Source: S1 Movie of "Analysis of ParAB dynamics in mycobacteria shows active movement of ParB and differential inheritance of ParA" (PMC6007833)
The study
The authors use microfluidics and time-lapse fluorescence microscopy to follow both proteins at once in living Mycobacterium smegmatis. ParB is a DNA-binding protein that binds parS sites, usually clustered near the chromosome's replication origin; ParA is an ATPase that binds DNA non-specifically and interacts with ParB.

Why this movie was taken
It is an example of the two proteins in the main reporter strain, ΔparAB [pMEND-AB], which lacks native ParA and ParB and makes inducible ParA-mCherry (presumably the red) and ParB-EGFP (presumably the green) from an integrated plasmid. The fluorescence appears over a transmitted-light image in a single panel. Cells grow at 37°C in a chamber perfused with medium and both inducers. Widefield, 63X objective, one frame every 15 min; the printed clock (h:min) runs from 00:00 to 09:00, although the caption says 8 h 45 min. The length of the white scale bar is not stated.

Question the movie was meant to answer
Where are ParA and ParB in the cell, and how do their positions change over time as the cells grow?

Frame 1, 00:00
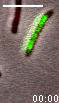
The cell is a *M. smegmatis* rod that must deliver a chromosome copy to each future daughter while it elongates. From other work, mycobacteria extend at their poles, usually faster at the old one. ParB gathers on parS sites and marks the origin region, while ATP-bound ParA coats DNA and is released when ParB stimulates its ATPase, a cycle thought to move origins apart. In mycobacteria ParA also binds the polar scaffold Wag31, and in newborn cells it gathers for a time near the new pole before spreading along the cell toward ParB (PMC10714820). Here both native proteins are replaced by inducible tagged versions, so the movie can follow ParA and ParB together as one cell grows and divides.

At the start this cell already contains abundant ParB-EGFP. The protein occupies most of the cell's length but leaves both tips nearly empty, as expected if ParB is largely held on the nucleoid. ParB is most concentrated in two zones, one toward each end, which could be separated origin regions, although the signal is too strong and diffuse to count foci. ParA-mCherry is not clearly resolved, so its position is still open. The neighbouring cell shows no obvious ParB and perhaps a faint ParA signal, suggesting that expression varies between cells. No constriction is evident in the main cell.

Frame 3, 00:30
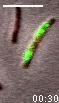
ParB is resolving into two separate domains, probably two segregated origin regions, each on its way to a different daughter. Half an hour ago ParB ran almost continuously through the cell. It thins at mid-cell by 00:15, and by 00:30 two strong zones flank a depleted middle. The zones have not clearly moved farther apart, so the change looks more like ParB leaving the centre than origins being transported. Changes in focus or expression could contribute.

ParA-mCherry can now be made out, mainly between the ParB zones, where it overlaps weaker ParB. This would fit ParA persisting on DNA away from the densest ParB, which stimulates its release. Alternatively, strong ParB signal may hide ParA elsewhere, or ParA may be gathering at a future division site.

The cell lengthened by roughly a tenth, so growth continues with the tagged proteins. A slight mid-cell narrowing may be early constriction, but division is not yet established.

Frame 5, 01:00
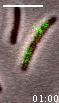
Each ParB domain now looks like a pair of complexes, so this cell probably carries four origin regions, two for each future daughter. By 00:45 the glare has dropped enough to show two compact ParB foci in each half; the pair farther along the bent end is still distinguishable at 01:00, while the other has blurred into a grainy patch. Origins duplicating before division would fit overlapping replication rounds, reported in a minority of *M. smegmatis* cells (about 11% at 37°C in rich medium, usually with only one of the two origins copied again; PMC5338351). These pairs may also have existed already inside the earlier saturated zones.

The pairs keep roughly their positions as the middle loses ParB, consistent with origins held in place within each half. ParB signal falls sharply overall, perhaps through bleaching, dilution or lower expression; a focus shift, which also darkens the neighbouring cell, may contribute. ParA remains weak between the pairs, with no clear polar focus.

The cell lengthens by about a tenth in half an hour, as fast as before. The suspected mid-cell narrowing has not persisted, so constriction is unsupported.

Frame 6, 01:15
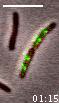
The cell keeps two ParB complexes in each half, which strengthens the reading of four origin regions, two per future daughter. The half that had blurred into a grainy patch at 01:00 again shows two separate ParB foci, so that patch was probably a loss of focus rather than the complexes dispersing. Both pairs now lie farther apart than when they were first resolved at 00:45, by roughly a quarter or more, while the cell has grown about 8%. Sister origins may therefore be starting to separate in both halves, but the foci are soft and the widening needs to persist before it counts. In each pair, the focus nearer mid-cell looks the more compact. The outer one is more spread out, perhaps reflecting how much ParB it holds or its depth in the cell.

The middle stays largely free of ParB, and weak ParA-mCherry persists beside it, next to the inner focus of the bent half. A faint ParA signal also appears at the straighter end's tip. This could be early polar recruitment, but it needs to persist before it counts. No septum or clear constriction is visible.

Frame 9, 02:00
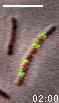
The cell now holds four well-resolved ParB complexes, and the pair in its straighter half has moved apart, probably as sister origins segregate within that future daughter. Their spacing grows by roughly a quarter by 01:45 and holds at 02:00, against about 8% elongation of the cell, so stretching alone is unlikely to explain it. The bent half's pair fluctuates but ends about as wide as at 01:15, keeping the extra spacing it had gained by then. It is now roughly half as wide again as at 00:45, while the cell has grown about 16%, so sister separation is under way there too. The foci blur at 01:30 and then return, which favours a focus change over the complexes coming apart.

ParA-mCherry is now clearer in the gaps: between the two inner complexes, and within the straighter half's pair. ParA enriched beside ParB fits ParB clearing ParA from nearby DNA, leaving gradients that could pull origins, but the movie cannot show that mechanism. ParA stays faint at the straighter tip, with no compact polar focus, so polar recruitment remains unproven. No septum is evident.

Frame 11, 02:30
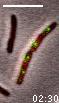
The two halves of this cell are now separating their ParB complexes at different rates, each half behaving like a future daughter. In the bent half, the pair's spacing nearly doubles while the cell lengthens only about 4%, so stretching cannot explain it. Most of that widening comes after 02:15, as the outer complex moves toward its tip and the inner one moves about as far toward mid-cell. The straighter half's pair widens by about a quarter, mainly because its inner complex approaches mid-cell. The inner complexes of the two halves therefore draw closer together, probably toward the future new poles.

ParA-mCherry forms a band between the sisters in each half, with another patch beside mid-cell. A band between sisters should pull them together in a simple ParA-gradient model, so ParA may instead be occupying DNA they have left behind. No compact polar ParA focus appears.

A notch now sits near mid-cell and could be early constriction or just a bend. ParB looks dimmer, partly through refocusing.

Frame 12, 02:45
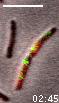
The cell largely holds the origin separation it has gained, now with almost no elongation. The ParB complexes of the straighter half move slightly farther apart, mostly as the inner one shifts toward mid-cell, while the spacing in the bent half hardly changes. Each of these steps is close to measurement error, so continued separation is not established.

ParA-mCherry is brighter and unevenly distributed. In the bent half it overlaps weaker ParB near the inner complex and extends toward mid-cell, leaving little around the outer complex. In the straighter half it lies between the sisters and also fills the region beyond the outer ParB complex to the tip. That strengthens the case for ParA recruitment at this pole, although it is a broad zone rather than a compact focus. The opposite tip remains dark. Refocusing may contribute to the brightening, but not easily to this asymmetry.

The mid-cell notch is less distinct, so early constriction remains unproven.

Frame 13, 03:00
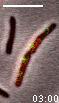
The cell pauses in separating its origins while keeping an uneven ParA distribution. It barely elongates. The ParB spacing in the straighter half slips back by about a tenth, so the small widening there at 02:45 was probably measurement or focus variation, and the bent half's spacing hardly changes. The larger separation gained by 02:30 remains. ParB foci look weaker, and the straighter half's outer complex is now only a grainy patch, but refocusing prevents reading this as ParB leaving DNA.

ParA-mCherry persists between the sisters in the bent half, strongest beside the inner complex and fading toward the outer one. In the straighter half it runs from near the inner complex to the tip, while the opposite tip remains dark. This asymmetry, surviving a focus change, supports ParA association with the straighter pole, though diffuse ParA could look similar.

A notch is clear again between the two inner ParB complexes, where a division site separating the pairs would lie. Early constriction is now more plausible, but a bend remains possible.

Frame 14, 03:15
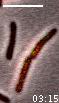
The cell is probably preparing to divide between its two inner ParB complexes. The notch between them has lasted a second frame and now cuts in more sharply, with the two halves slightly offset across it. That favours a forming division site over a simple bend, though no gap shows that the daughters have separated. Total length barely changes.

The inner complexes lie nearer the notch, on opposite sides, continuing the drift toward the prospective new poles. The bent half's complex is the clearest. The straighter half's inner complex has faded to weak grains, so its apparent shift is uncertain. Neither outer complex is resolved reliably. Because all the signals dimmed together, focus, bleaching or lower expression are likelier than ParB leaving its parS sites.

ParA-mCherry remains strongest beside the bent half's inner ParB and falls off toward that dark tip. In the straighter half it is weaker and more even, still reaching the tip but without enrichment there, so the case for polar recruitment weakens.

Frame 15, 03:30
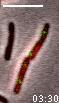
The cell still holds four ParB complexes, so the weak or missing foci at 03:15 mostly reflected focus rather than loss of ParB from its DNA sites. Both outer complexes are sharp again, well inside their tips. The straighter half's inner complex now lies clearly back from the notch, so the approach toward mid-cell reported for it at 03:15 is not supported. The bent half's inner complex stays close to the notch, near one side of the cell.

ParA-mCherry forms a strong zone in the bent half, from around the notch past the inner ParB complex and fading about halfway to the outer one. Its sister complexes thus sit in very different ParA surroundings, whereas in the straighter half ParA fills the space between sisters and reaches the tip, again without a compact polar focus.

The bent half has swung straighter, yet the notch and the offset between halves persist. This strengthens the case for a division site, although separation is not visible. Elongation is only about 2%, within measurement error.

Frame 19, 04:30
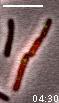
The cell deepens its probable division site while its four ParB complexes broadly hold position. The kink between the halves is sharper, and a pale line appears to cross it at 04:15. ParA-mCherry reaches this site on the bent side but is sparse just across it, which would fit a forming septum limiting exchange. The halves remain joined, so separation is not established.

In the bent half, ParA ends more abruptly than the gradual fade I described at 03:30, next to a narrowing that persists through 04:30. One ParB complex lies on either side, so this could be a second division site, though a bend out of focus could look similar.

In the straighter half, ParA still reaches the tip beyond the outer ParB, strengthening an association with that pole without proving anchoring. ParB foci brighten through 04:15, then all weaken together with refocusing, so loss from parS is unlikely. Elongation is only about 4% in an hour.

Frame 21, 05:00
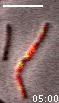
The formerly straighter half bends sharply between 04:30 and 04:45 and keeps that shape at 05:00, probably because a division site between its two ParB complexes has given way on one side. From other work, mycobacterial daughters separate by abrupt "V-snapping" as the outer wall tears, leaving them hinged. A bend imposed by flow remains possible, since the neighbours also shift and no gap or septum is visible here.

The other half's narrowing persists, again between its inner and outer ParB complexes. With the central kink, the chain therefore has three candidate division sites separating four ParB complexes, as if four daughters will each inherit an origin region.

The inner ParB complexes stay on either side of the dark central junction. ParA-mCherry remains strongest beside the one in the originally bent half, and lies on both sides of the new bend. Both proteins look brighter at 05:00, but the outlines blur and pale while the signal averaged along the chain hardly changes, so focus rather than expression probably explains that. Elongation is about 4%.

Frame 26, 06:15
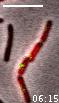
The chain is now partitioning into four cell-like compartments, each with ParB in it, so origin segregation appears to have run ahead of separation. The two outer sites, still doubtful at 05:00, sharpen from 05:30. By 06:15 nearly pale gaps flank the inner pair, making a flow-imposed bend or blur an insufficient explanation for either. The central site, first to appear, keeps its offset without a clear gap. All compartments remain aligned, so full detachment is unproven.

ParA-mCherry now follows these boundaries: it fills the bent half's inner compartment and drops sharply at its outer edge, suggesting that septa limit exchange and siblings inherit unequal ParA. In the other inner compartment, ParA is strongest between ParB and the hinge.

That compartment's ParB focus brightens at 06:15, perhaps through focal depth. The other inner focus stays beside the central junction; the outer foci are faint. ParA's alternating brightness probably reflects refocusing. The chain elongates roughly 5–10%, and its lower end reaches the field's edge.

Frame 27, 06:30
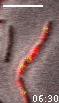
The chain keeps one ParB complex in each of its four compartments, supporting the idea that each prospective daughter already holds an origin region. Both outer complexes, faint at 06:15, are distinct again, and the two inner ones now have similar brightness. The bright inner focus at 06:15 was therefore probably a focal-depth effect rather than local ParB accumulation. The inner complexes still flank the dark central junction.

ParA-mCherry now shows a clearer arrangement: in three compartments, and more weakly in the fourth, it occupies the stretch between ParB and the nearest outer division site. The originally bent half's tip stays dark, whereas ParA also lies beyond the outer ParB in the other half. This fits ParA remaining on DNA, or gathering toward prospective new poles, away from ParB; no compact polar focus distinguishes these.

The outer sites remain narrow, but their gaps look less distinct as the neighbouring cell also blurs, so this is not evidence of rejoining. Detachment and further elongation are not evident.

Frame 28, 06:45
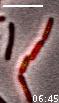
The two inner compartments have probably divided from each other. At the central junction their blunt ends now lie side by side, overlapping slightly instead of meeting across a notch. Such a step is hard to make by bending one continuous rod, and suggests new poles that have slipped past each other but remain attached. The neighbour's outline sharpens too, so focus may be revealing a separation that already existed. The outer sites persist, one as an offset and the other as a sharp hinge, with the compartments still touching.

ParB remains clear in the originally straighter half's inner compartment, now set back from its new pole. Its counterpart across the junction is reduced to weak signal at the compartment's end, and both outer foci are faint. ParA dims as well, so refocusing is likelier than ParB leaving parS.

ParA-mCherry still fills the originally bent half's inner compartment, but no longer peaks near its outer division site, which weakens the gathering toward that prospective pole suggested at 06:30. Elongation is not evident.

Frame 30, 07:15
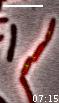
The two inner daughters keep their ParB complexes at unequal distances from the poles formed at the central junction. The side-by-side ends persist through 07:15, which supports the division inferred at 06:45, though the cells remain attached. Weak at 07:00, ParB returns as a compact focus set back from the junction in one daughter and as grains almost against it in the other. This again favours focus over ParB leaving parS. Those grains are too poorly resolved to count as two origins.

ParA-mCherry in both inner daughters lies mainly on the side of ParB away from the junction, consistent with ParA on DNA that ParB has not cleared. In the originally bent half's daughter it is strongest mid-compartment and weakens near the outer division site, so it is not gathering there.

The originally bent half's tip, dark until 06:45, shows weak ParA in two successive frames, so its exclusion is not fixed. This could be spreading ParA or refocusing, without a polar focus. The other outer compartment lacks resolvable ParB. The three daughters that stay in view lengthen together by 2–3% in half an hour, while the neighbour does not, so slow growth continues after division.

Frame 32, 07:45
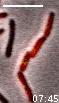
The chain keeps ParB in each compartment where it can be resolved, and ParB has reappeared in the straighter half's outer daughter. Its absence at 07:15 therefore probably reflected focus rather than loss of an origin region. The straighter half's inner daughter nearly loses its ParB focus at 07:30, then regains it as a broad band at 07:45, still set back from the central junction. The other inner daughter keeps ParB grains almost against that junction.

ParA-mCherry is again strong in the originally bent half's inner daughter. Across the junction it lies mainly between ParB and the outer hinge, leaving the new-pole end dark. The originally bent half's tip is dark again, so the ParA spreading I considered at 07:15 is not supported. Fluorescence has lain slightly toward the same side of the cells throughout and spills farther in blurred frames like this one, so a steady channel offset makes fine positions and that dark tip uncertain.

The straighter half's hinge now separates two rounded ends more distinctly, strengthening division there without proving detachment. The daughters between the bent half's tip and the hinge have together gained another 2–3%, so slow growth goes on.

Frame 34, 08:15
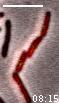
The four daughters keep their separate ParA and ParB territories, with little sign of further origin movement although they are still growing. The straighter half's inner daughter concentrates ParB near its middle at 08:00 and still carries it there as dimmer grains at 08:15, well back from the central junction. ParA-mCherry continues from there toward the hinge, while the junction end stays poor in ParA.

In the other inner daughter, weak ParB grains now reach toward mid-compartment. ParB may not be as tightly confined beside the junction as it seemed at 07:45, but the grains are too faint to show origin transport. Its ParA is strongest on the junction side and falls off toward the outer site.

The originally bent half's tip remains dark through a large focus change, so its ParA depletion, uncertain at 07:45, now looks real. The step between the inner daughters also persists and their blunt ends look more distinct, supporting completed division while they remain attached. From the bent half's tip to the hinge the daughters gain 3–4% in half an hour, beyond the 1% or so by which the non-growing neighbour varies, and the general dimming at 08:15 is mostly refocusing.

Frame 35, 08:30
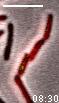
The daughters hold their arrangement, while the boundary between the originally bent half's two daughters becomes clearer at the level of ParA. ParA-mCherry reaches the outer daughter's end at this site, but the inner daughter's facing end is nearly dark. Such a step is hard to maintain in shared cytoplasm, so it supports a closed septum there, although ParA held on separate nucleoids could also contribute. The inner daughter keeps its ParA toward the central junction, and its ParB is now barely detectable.

In the straighter half's inner daughter, ParB is again a compact complex, well back from the junction, with ParA between it and the hinge. The complex lies slightly closer to the hinge than the grains at 08:15, but that difference is within their blur. Its return supports refocusing rather than ParB reassembling on parS. The outer daughters show only faint grains or no resolvable ParB. The whole field shifts together, so the chain's displacement is drift. The daughters gain about 2–3% in length, close to the error for one step but in line with their slow growth.

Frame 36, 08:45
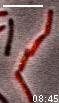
The daughters still hold separate ParB complexes, and the straighter half's outer daughter now shows ParB again, as a soft patch set back from the hinge. This fits the faint signal at 08:30 being a focus effect rather than loss of an origin region. ParA-mCherry lies in that daughter between ParB and the hinge, so ParA occupies the hinge side of ParB in both daughters meeting there. A broad patch like this does not show polar anchoring.

In the straighter half's inner daughter, ParB spreads into a band reaching toward the central junction. The outlines are softer again and fluorescence is still offset toward one side of the cells, so this is probably blur rather than origin movement.

The originally bent half's inner daughter keeps its outer end poor in ParA beside a ParA-rich sibling, which further supports a closed septum. ParA comes closer to that sibling's tip, making the lasting depletion I claimed at 08:15 less certain. Elongation is not measurable in this single step, and the chain remains attached.

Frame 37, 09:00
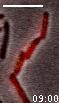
The four daughters end the movie attached and still growing slowly, with ParA and ParB distributed unequally between siblings. Three daughters, from the originally bent half's tip to the hinge, have lengthened by about a sixth since 06:15, including roughly 3% in this last step, while the neighbour has kept its length. In the straighter half's inner daughter, ParB remains near mid-compartment as a grainy band, with ParA-mCherry between it and the hinge and little at the central-junction end. Across that junction, ParA still fills the other inner daughter's new-pole end and falls off sharply toward its outer sibling, again fitting a closed septum.

In the straighter half's outer daughter, the hinge end is now dark and ParA lies farther along the cell, so the hinge-side enrichment I described at 08:45 was not stable. The originally bent half's extreme tip is dark again, supporting only a small ParA-poor cap there, and channel misalignment could exaggerate both dark ends. ParB is not resolved in the outer daughters, which, given its earlier returns, probably reflects dimness or focus rather than lost origins. No compact polar ParA focus is established.

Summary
This *M. smegmatis* cell separated its origin regions well before its daughters came apart. From other work, ParB marks origins by binding parS, and ParA on DNA helps move and position them. At 00:00 ParB-EGFP filled most of the cell. It cleared from the middle by 00:30 and resolved into four complexes by 00:45–01:00, probably two origin regions per half. Sister complexes moved apart between 00:45 and 02:30, faster than elongation alone would explain, with the largest step in the bent half after 02:15. ParA-mCherry became clear in the spaces around ParB and rose until about 04:15, while ParB signal fell roughly tenfold over the movie.

A central notch at 02:30–03:15 became a probable division site. A second site in the bent half was suspected at 04:30, and the other half bent sharply between 04:30 and 04:45. By 06:15 there were four compartments, each with ParB, and at 06:45 the two inner daughters overlapped side by side, probably divided. They were still attached at 09:00. Elongation was about 40% by 02:30 and about 10% over the next two hours. It then continued slowly: the three daughters that stayed in view gained nearly a quarter in total length from 04:45 to 09:00.

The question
The movie answers this partly. ParB's arrangement is fairly clear: it forms discrete complexes, two per half, whose separation is best seen at 02:00–02:30. The inner pair then flanks the central division site (04:30, 07:15), set back from the new poles to different degrees. ParA is broader, lying between sister complexes (02:30) and later filling compartments unequally (04:30, 07:15, 09:00). It often overlaps weaker ParB.

ParA's dynamics remain uncertain. It reached one tip without forming a compact focus, so polar recruitment is unproven, and the hinge-side enrichment at 08:45 was gone by 09:00. Early ParB saturation, refocusing and a steady offset between fluorescence and cell outline prevent reliable comparisons of fine position or exact intensity.

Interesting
Growth slowed from about 14% to 5–6% an hour but did not stop, and no ParB duplication beyond four complexes was resolved, as the visible balance shifted from ParB to ParA. Excess ParA, light damage or poor feeding might slow the cell cycle. The slowing is fairly secure, but its cause is unknown, and later one daughter partly leaves the field. Varying each inducer, reducing light and adding a replisome marker would test this.

The neighbour shows no obvious ParB and hardly changes length from 02:30 to 09:00. It could be arrested without ParB, or simply dormant or dead. Its lack of growth is clear, but one cell cannot show cause. Viability stains and growth measured against ParB level in many cells would help.

The four daughters stay attached and keep growing while siblings hold unequal ParA. Septa may close long before the walls part, fixing unequal inheritance. I am moderately confident in the boundaries, less so in closure. Membrane dye, photobleaching ParA on one side of a septum, and comparison with wild-type cells would test it.

